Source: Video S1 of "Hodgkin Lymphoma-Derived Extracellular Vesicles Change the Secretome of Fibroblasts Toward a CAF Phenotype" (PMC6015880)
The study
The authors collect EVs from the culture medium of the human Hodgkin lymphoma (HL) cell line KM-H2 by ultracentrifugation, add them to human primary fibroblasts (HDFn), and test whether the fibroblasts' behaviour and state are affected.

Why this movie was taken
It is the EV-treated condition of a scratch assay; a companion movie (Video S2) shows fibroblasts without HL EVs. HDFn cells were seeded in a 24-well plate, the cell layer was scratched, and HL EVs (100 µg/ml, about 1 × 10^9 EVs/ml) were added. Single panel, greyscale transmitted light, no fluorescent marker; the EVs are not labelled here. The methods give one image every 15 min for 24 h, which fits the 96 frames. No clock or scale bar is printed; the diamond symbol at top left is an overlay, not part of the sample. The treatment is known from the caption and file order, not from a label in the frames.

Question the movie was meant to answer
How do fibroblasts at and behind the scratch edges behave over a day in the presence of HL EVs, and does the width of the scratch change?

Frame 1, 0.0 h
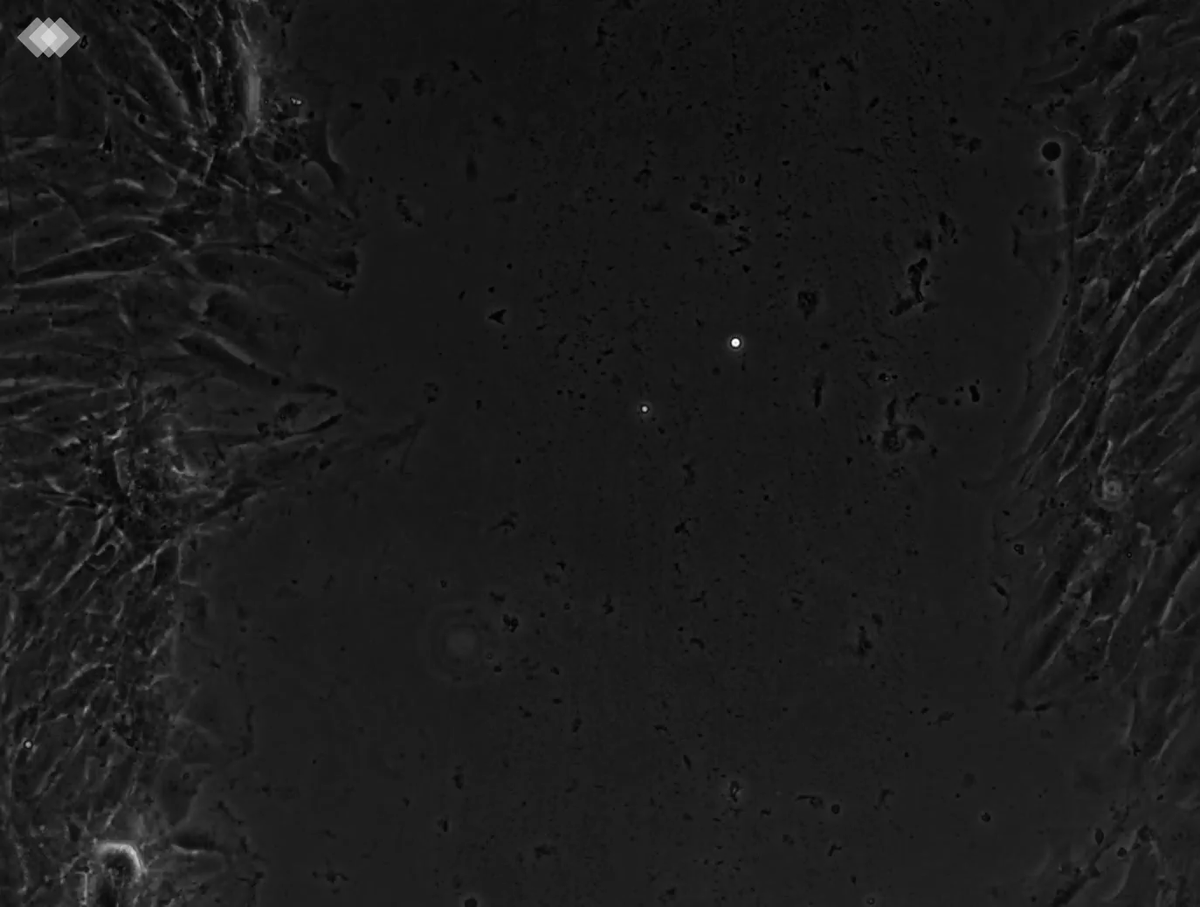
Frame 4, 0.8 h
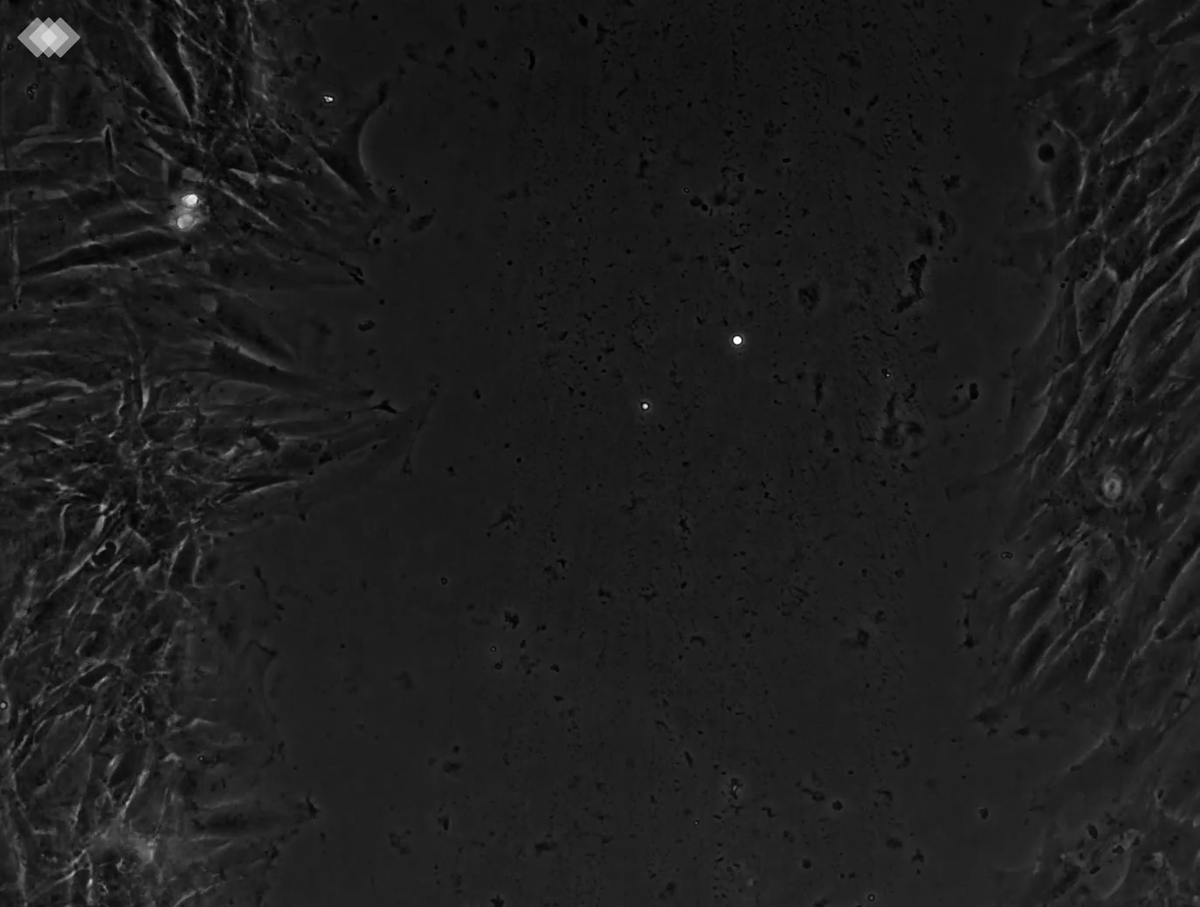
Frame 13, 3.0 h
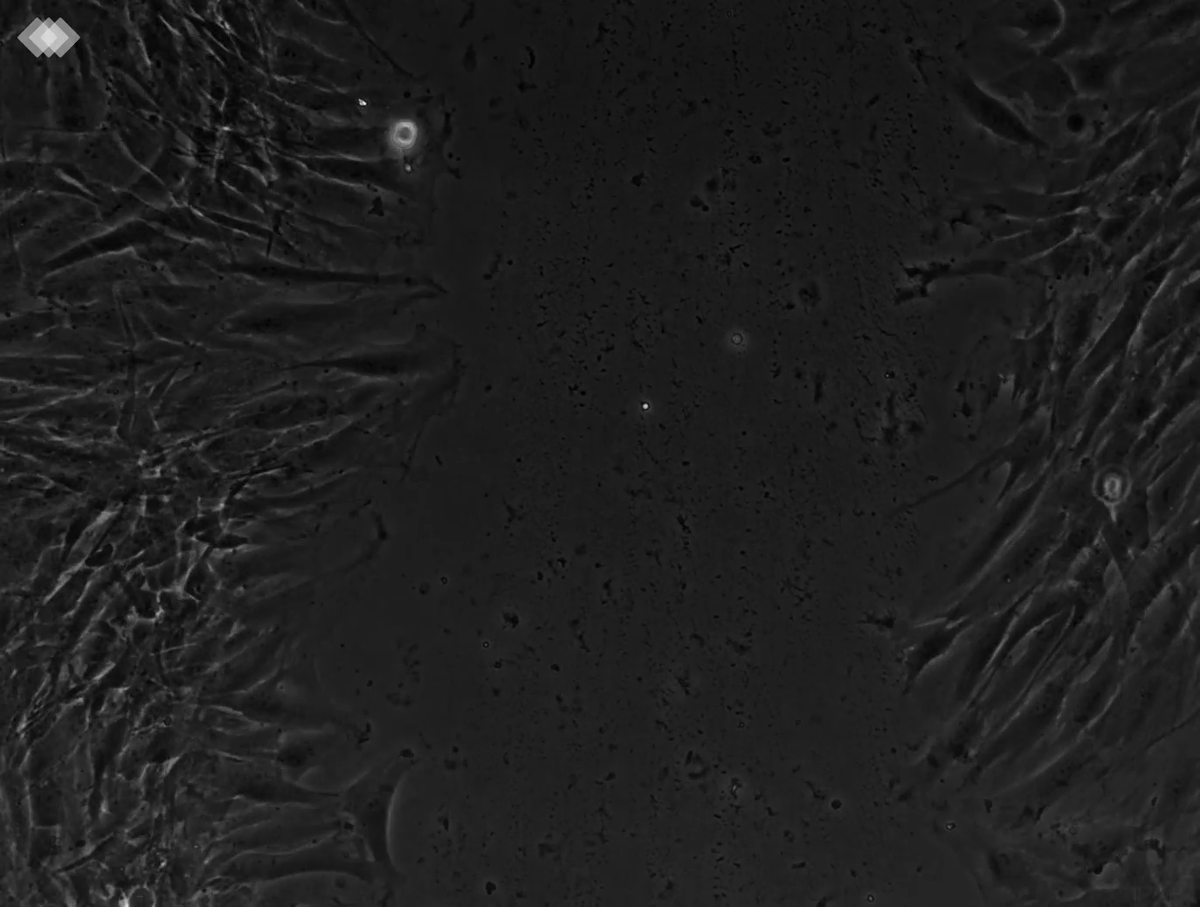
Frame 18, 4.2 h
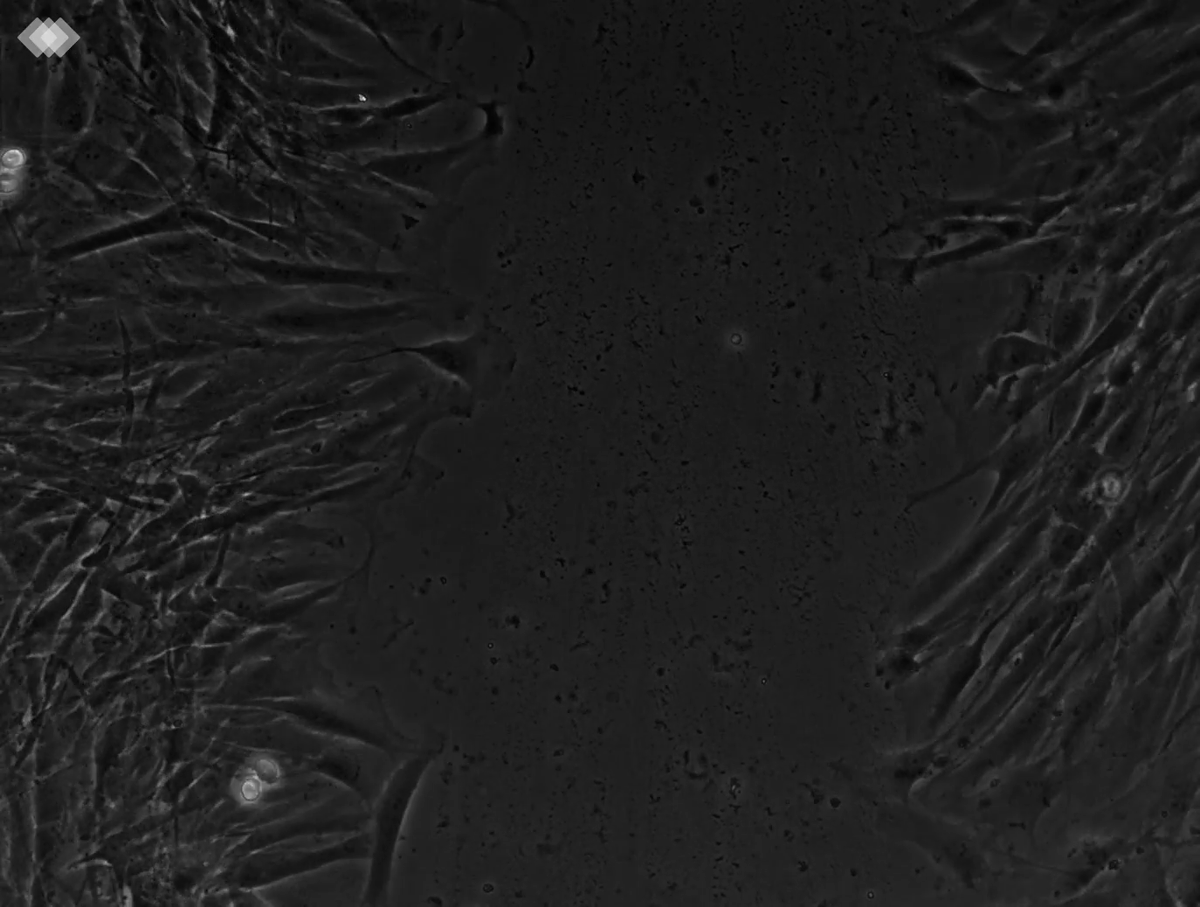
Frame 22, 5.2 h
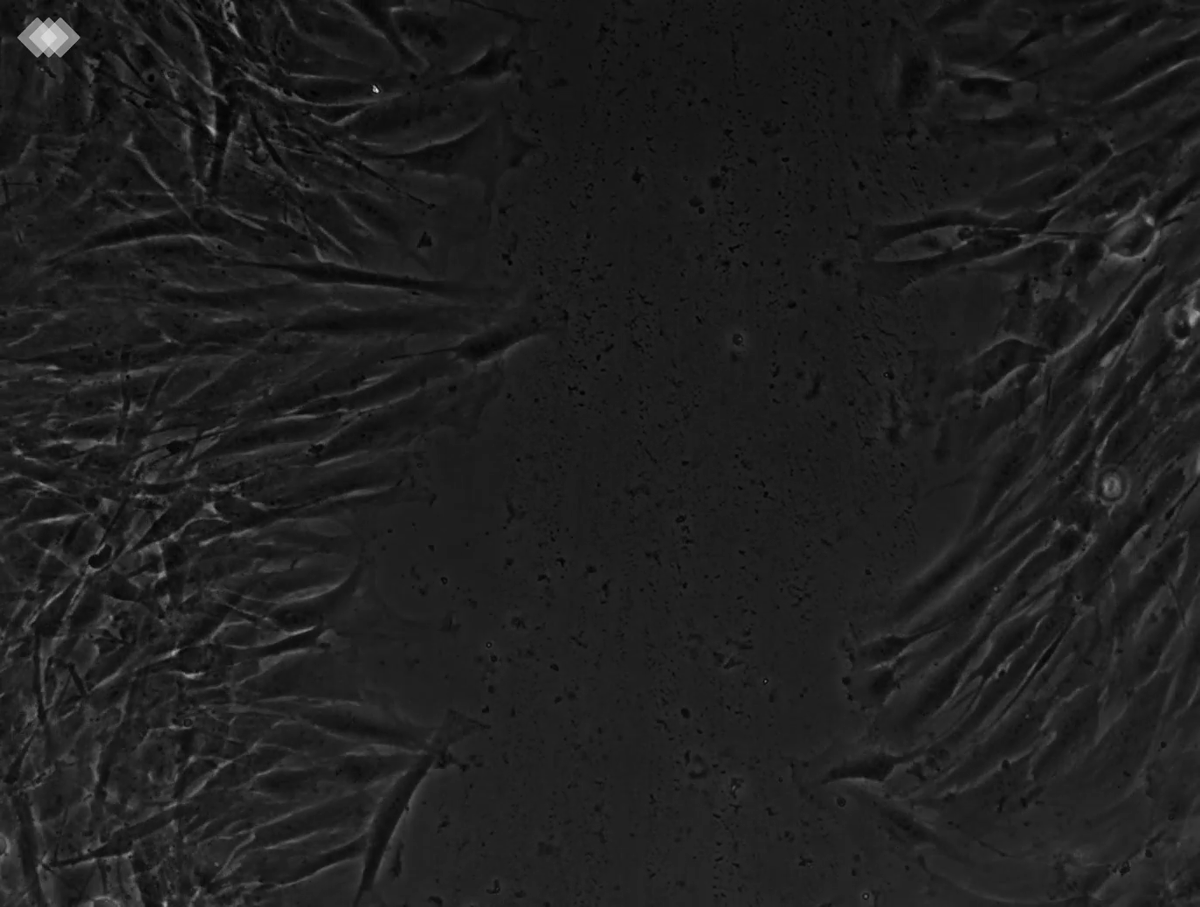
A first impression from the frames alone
The original scratch line stays visible as an order-disorder boundary. Frames show: behind the straight cut stretch the cells form a criss-crossed, short-textured mesh at the start and still do at 23.8 h. The cells beyond the cut become long, parallel and perpendicular to it. The transition stays close to the original edge for many hours after closure. Inference: the closed layer keeps a 'scar'. Migrating cells align by moving onto bare surface, while cells behind the cut may be jammed, damaged, multilayered or held by older matrix. The background does not predict a lasting boundary.

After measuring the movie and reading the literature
A tangled cell patch outlasts wound closure
When fibroblasts closed a scratch, part of the layer behind the cut that was already tangled stayed tangled for a day while cells in the gap lined up, and a similar but more ragged border formed without the cancer vesicles.

The first reader saw a tangled mesh behind the lower left cut, parallel cells beyond it, and a border that outlives closure. This is really there. Order behind the cut stays at 0.25-0.40 all day, while the ground that was empty reaches about 0.8, with cells perpendicular to the cut. The mesh has as much contrast as the ordered area, its order falls with window size as crossing processes should, and the stage did not drift. The border ends about 59 px gapward of the cut.

What is doubtful is the "scar". Replicates, depth, matrix stain and a pre-scratch frame are missing, and one test I could run went against my first reading. I had thought the mesh stays tangled because it is slow. Over 32 margin segments in the two movies, drift does not predict late order or gain of order, so I drop that cause.

What survives is a count. Of 20 segments that began ordered, none became disordered. Of 12 that began disordered, 7 stayed so and 3 became well ordered. Disorder was thus present when filming began and was not made during closure, but it does not always last. The border marks only part of the margins. The untreated movie shows it too, at its lower right, where 2 of 3 disordered segments stayed so. Vesicles are not needed, although one field per condition cannot test whether they matter.

Is the border tied to place or to cells? From frame 25 to 49 tracers outran it in 19 of 20 bands across both movies, so early on cells pass through it. From frame 49 to 94 this holds in only 14 of 20, and in the untreated movie the line becomes ragged, individual bands moving -125 to +64 px from frame 25 to 94. A place-bound line is therefore possible early and unproven later.

The plainest account is that cells filling free space align, while some patches behind them keep an older tangle, so the two meet near the cut. Crossing layers or old matrix may hold the tangle; overlapping processes can be seen, but nothing here tests it.

The source paper measures only closure, and its endpoint pictures do not address order. Nearest known work is crisscross layering at stationary frontiers in spindle cells; zone-dependent orientation has been measured in a fibroblast scratch. New here is only the place of such a border, near a former cut. It is real, modest and unexplained.

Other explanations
1. Crisscross multilayer and/or old matrix holds the mesh (about 40%, compatible with the main explanation). For: processes at several angles appear to overlie flat cells at frames 40-96; crisscross layers at immobile frontiers are known. Against: nothing direct; no depth or matrix data, so overlap is only an appearance.
2. The scratch damaged or compacted the lip and made the disorder before frame 1 (about 15%). For: bright dense material at the cut in frame 1. Against: 20 of 32 segments behind the cuts began ordered. Not excluded without a pre-scratch frame.
3. Slow or jammed reserve (about 15%). For: low mean drift in the EV mesh. Against: segment test negative; two segments with the largest loss of order in the mesh drifted 65-71 px gapward, and left rows 260-360 ordered with only -7 to +13 px of drift; the control patch drifts 0.5-1.1 px/frame.
4. Border simply carried by cells (about 15% overall; open for the late half). Against early on: 9 of 10 and 10 of 10 bands.
5. EV effect as sole cause (under 5%). Against: control.
6. Image artefact (under 3%). Against: fixed spot, contrast, window test.
7. Unrelated patch that happens to end at the cut (about 10% as a full account). True in that the disorder predates the movie; the border's position is still set by the empty ground.

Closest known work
- PMC10019763 (opened, passages), Crisscross multilayering of cell sheets, 2023: nearest known. Same: spindle cells form ordered domains with slow or stationary frontiers where layers stack crosswise with secreted matrix; it credits Elsdale and Foley 1969 with crisscross bilayers of embryonic lung fibroblasts at immobile frontiers. Differs: myoblasts, no scratch. Left as new: only that such a border lies near a former cut after closure, in parts of one margin in each of two movies.
- PMC2107743 (Elsdale and Foley 1969): not in the open collection; known only through the paper above.
- PMC9794538 (opened, passages): 3T3 scratch, structure-tensor orientation; irradiated cells near the margin orient toward the wound and zones prefer different angles, controls isotropic. Differs: no border followed after closure.
- PMC7996888 (opened, passages): glioblastoma scratch-edge tracking; no lasting border in the passages read.
- PMC8478414 (abstract opening only): confined fibroblasts align radially only at the pattern boundary; different setting.

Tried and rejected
- Slow flow as the cause of retained disorder: tested on 32 margin segments, not supported.
- A lasting line along the whole cut: rejected; 7 of 32 segments began and stayed disordered.
- Disorder made during closure: 0 of 20 ordered segments lost order.
- A steady control border: the steady median hides band changes of -125 to +64 px.
- EV-specific scar: rejected as sole cause.
- Stage drift: first spot tracking used the wrong place and was discarded; whole-frame correlation suggested about 10 px, but the correct fixed spot shows at most 4 px.
- Ten literature searches found no paper on the old cut as an order border; the search covers titles and abstracts only.

